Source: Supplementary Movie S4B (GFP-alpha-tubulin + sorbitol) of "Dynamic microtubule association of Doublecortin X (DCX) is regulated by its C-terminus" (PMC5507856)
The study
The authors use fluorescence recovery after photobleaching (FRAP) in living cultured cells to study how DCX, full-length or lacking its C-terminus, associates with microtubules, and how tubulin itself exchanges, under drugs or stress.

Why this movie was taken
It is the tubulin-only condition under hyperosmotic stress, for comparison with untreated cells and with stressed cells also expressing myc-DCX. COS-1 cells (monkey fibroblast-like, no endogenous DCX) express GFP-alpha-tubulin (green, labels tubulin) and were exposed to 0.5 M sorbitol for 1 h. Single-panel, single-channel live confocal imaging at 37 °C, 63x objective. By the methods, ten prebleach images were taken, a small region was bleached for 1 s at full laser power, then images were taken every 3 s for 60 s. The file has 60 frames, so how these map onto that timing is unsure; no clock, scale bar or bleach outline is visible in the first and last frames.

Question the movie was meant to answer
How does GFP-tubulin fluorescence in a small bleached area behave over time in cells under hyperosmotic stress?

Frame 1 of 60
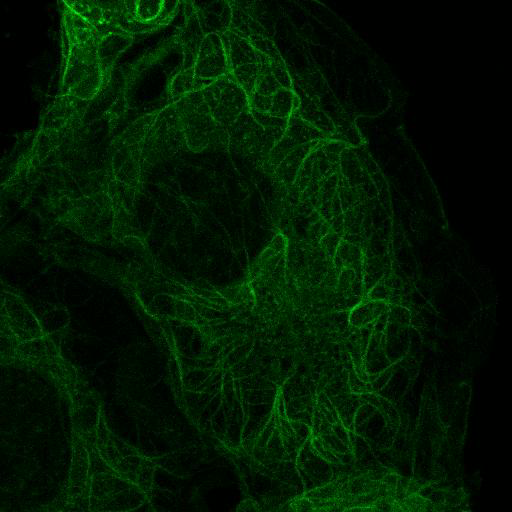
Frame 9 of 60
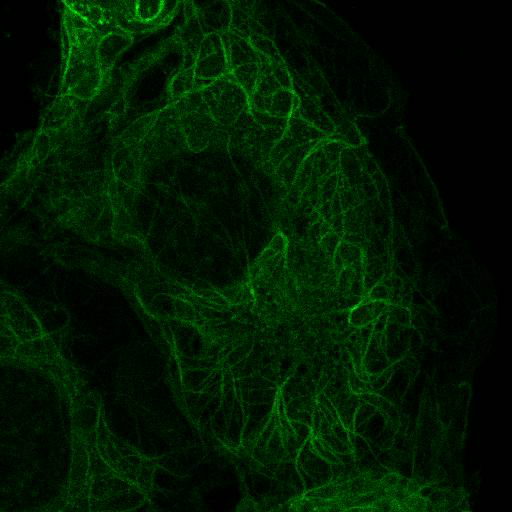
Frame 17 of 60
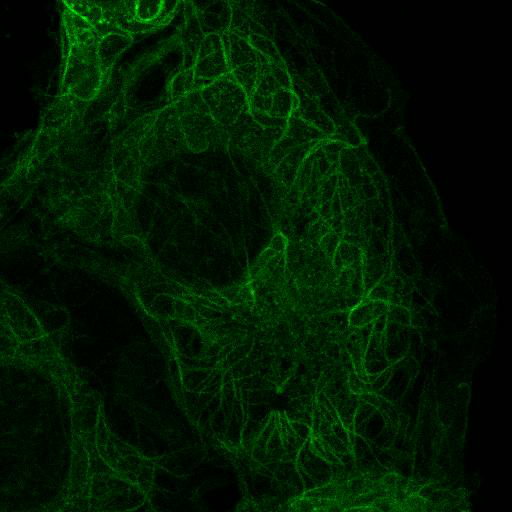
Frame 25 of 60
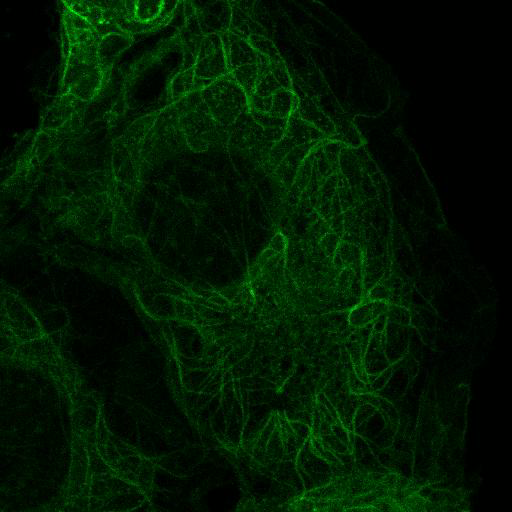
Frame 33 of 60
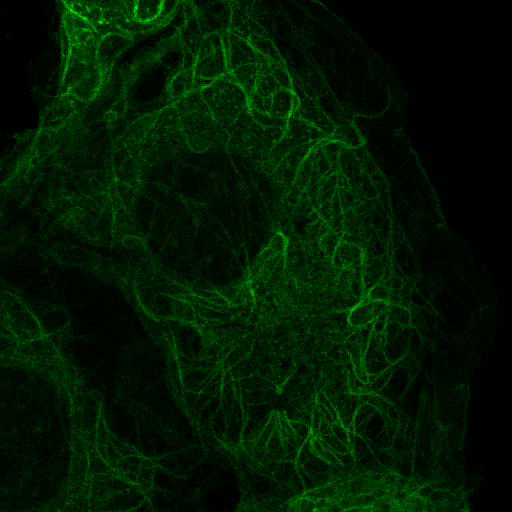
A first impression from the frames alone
A freely diffusing tubulin pool seems almost absent: the haze holds a sharp-cornered dark square after the bleach. Seen: at frame 11 the haze and the filaments are both dark in a crisp square, and the notes measure only about 6% of prebleach signal there, against about 30% at the end. Established: free dimers (about 5 µm²/s in sea urchin extract, cited in the notes) should cross a patch of about 2 µm in around a second or less, so a free pool should have refilled before or around frame 11. Inference: most of the haze is not ordinary free dimer. Stress may have trapped tubulin in oligomers, in a gel-like crowded cytoplasm, on organelles or in short unresolved polymer. The background does not predict this, and it would change what the FRAP curve reports.

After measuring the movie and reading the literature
Bleached patch starts dark, haze returns slowly
In one sorbitol-stressed cell the bleached patch does start almost black, but its crisp sides are video compression, and the faint tubulin light around it returns slowly over tens of frames, so fast-moving free tubulin looks scarce there but trapping is untested.

The question is whether hyperosmotic stress removes freely diffusing tubulin, since the haze is black inside the bleached square in the first image. The decisive tests (a sub-second image after the bleach, free GFP in the same stressed cell, nocodazole plus sorbitol, a turnover model) are missing, so mechanism stays open.

The darkness is real in this one cell. The patch falls to 0.057 of its prebleach light at frame 11 and reaches about 0.32 by frame 60. But it is a poor place to read haze. It is packed with filaments, with almost no filament-free pixels. Its mean was 70 grey levels where the nearby dim floor is 14-18, so a fully refilled free pool would add at most about a quarter (inference). The sharp sides fall on compression lines, the depletion fades over about 9 px on the left, and black is clipped.

Around the square the haze does come back. In the 4-7 px ring it goes from 0.13 to 0.60 while filament pixels go from 0.05 to 0.27. A wholly immobile haze is rejected in 5 of 5 cells. In this cell a slow mobile class, D about 0.3 um2/s and fraction 0.6, fits better than a normal fast pool, but no cell is fitted well and almost immobile material is only moderately worse.

The reader is right on one point: a normal 5 um2/s pool should have shown more light, 0.57 of its level at 0.3 s and 0.77 at 0.8 s in simulation, and this cell has the lowest first-frame residual of five, 0.17 of the dim floor against 0.48-0.94. Leftover bundle light weakens that comparison in the two DCX cells.

Whether stress is the cause is not shown. A wide, fast-refilling halo is clear in 2 of 2 unstressed cells and within about 1.5 sd of null in 3 of 3 sorbitol cells at 17-22 px, but one sorbitol cell shows it in neighbouring rings, and fitted D overlaps in 1 of 2 controls. All four other tubulin movies have a dark first patch, and the paper's unstressed free GFP and nocodazole-freed tubulin are also dimmed at time zero.

Texture that persists in 3 of 3 sorbitol cells but 0 of 2 unstressed suits stable polymer in the haze. My reading is slow tubulin plus unresolved polymer. The nearest paper opened shows eGFP about fivefold slower under hyperosmotic stress. Photoswitching can also darken the first image. The source plots slower whole-patch recovery. Trapped tubulin remains possible, unproven.

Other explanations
(1) Free pool nearly absent, haze trapped in oligomers or gel (about 15%): for, lowest first-frame residual of 5 cells and poor fit of a normal fast pool here; against, wholly immobile haze rejected 5 of 5; a trapped share of about 40% is not excluded. 
(2) Haze mainly out-of-focus or unresolved microtubules recovering by turnover (about 20% as main cause; also a contributor to the best reading): for, 0.9 NA objective and texture that persists to the end in 3 of 3 sorbitol cells (0.85, 0.86, 0.84) against 0 of 2 unstressed (0.23, 0.19); against, the mask may include dim filaments, and cell movement could lower the unstressed values. Turnover was not modelled. 
(3) Timing alone (about 5%): for a 1.5 um square and 1 s bleach, D=5 gives 0.19 of the free level at 0.02 s, 0.57 at 0.3 s, 0.77 at 0.8 s; needs imaging within tens of ms, and the delay is not stated. 
(4) GFP photoswitching, which can dim the first image and mimic recovery (about 5% as main cause); untested here. 
(5) Clipping and compression: shown to be present, explain the sharp sides and part of the blackness, not the slow rise.

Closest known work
PMC10363123 (opened) is nearest: by FCS, eGFP diffuses about fivefold slower under hyperosmotic stress (290 mM NaCl, N2a cells), read as crowding and viscosity. Same: slower soluble protein under hyperosmotic stress. Different: inert GFP, other cell, other osmolyte. Left as new: only a hint that the tubulin haze is slow in one sorbitol cell. PMC5507856 (source, opened): same cell and slower whole-ROI recovery; haze not separated from filaments. PMC4169462 (opened): photoswitching can dim the first post-bleach image and distort the bleach profile. PMC6451077 (abstract only): FRAP model with diffusion during bleaching. A recalled study of osmotic change and microtubule rates was not found and is only a lead.

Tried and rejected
Sharp corners as evidence of immobility: rejected, codec block lines. Duplicate frames or saturation: none in this movie. Core returning to the dim floor as proof of haze recovery: dropped, because core filament pixels recover too. Stress slows D as a group claim: dropped, 1 of 2 unstressed cells overlaps. Core haze measured directly: too few pixels. GFP-DCX + nocodazole as a soluble control: detector locked on a moving vesicle, no conclusion. Absolute D: indicative only, since it assumes 1 s frames, a 0.5 s delay and pixel sizes read from figure scale bars (about 0.083 um here, about 0.135 um for the S4A cell).

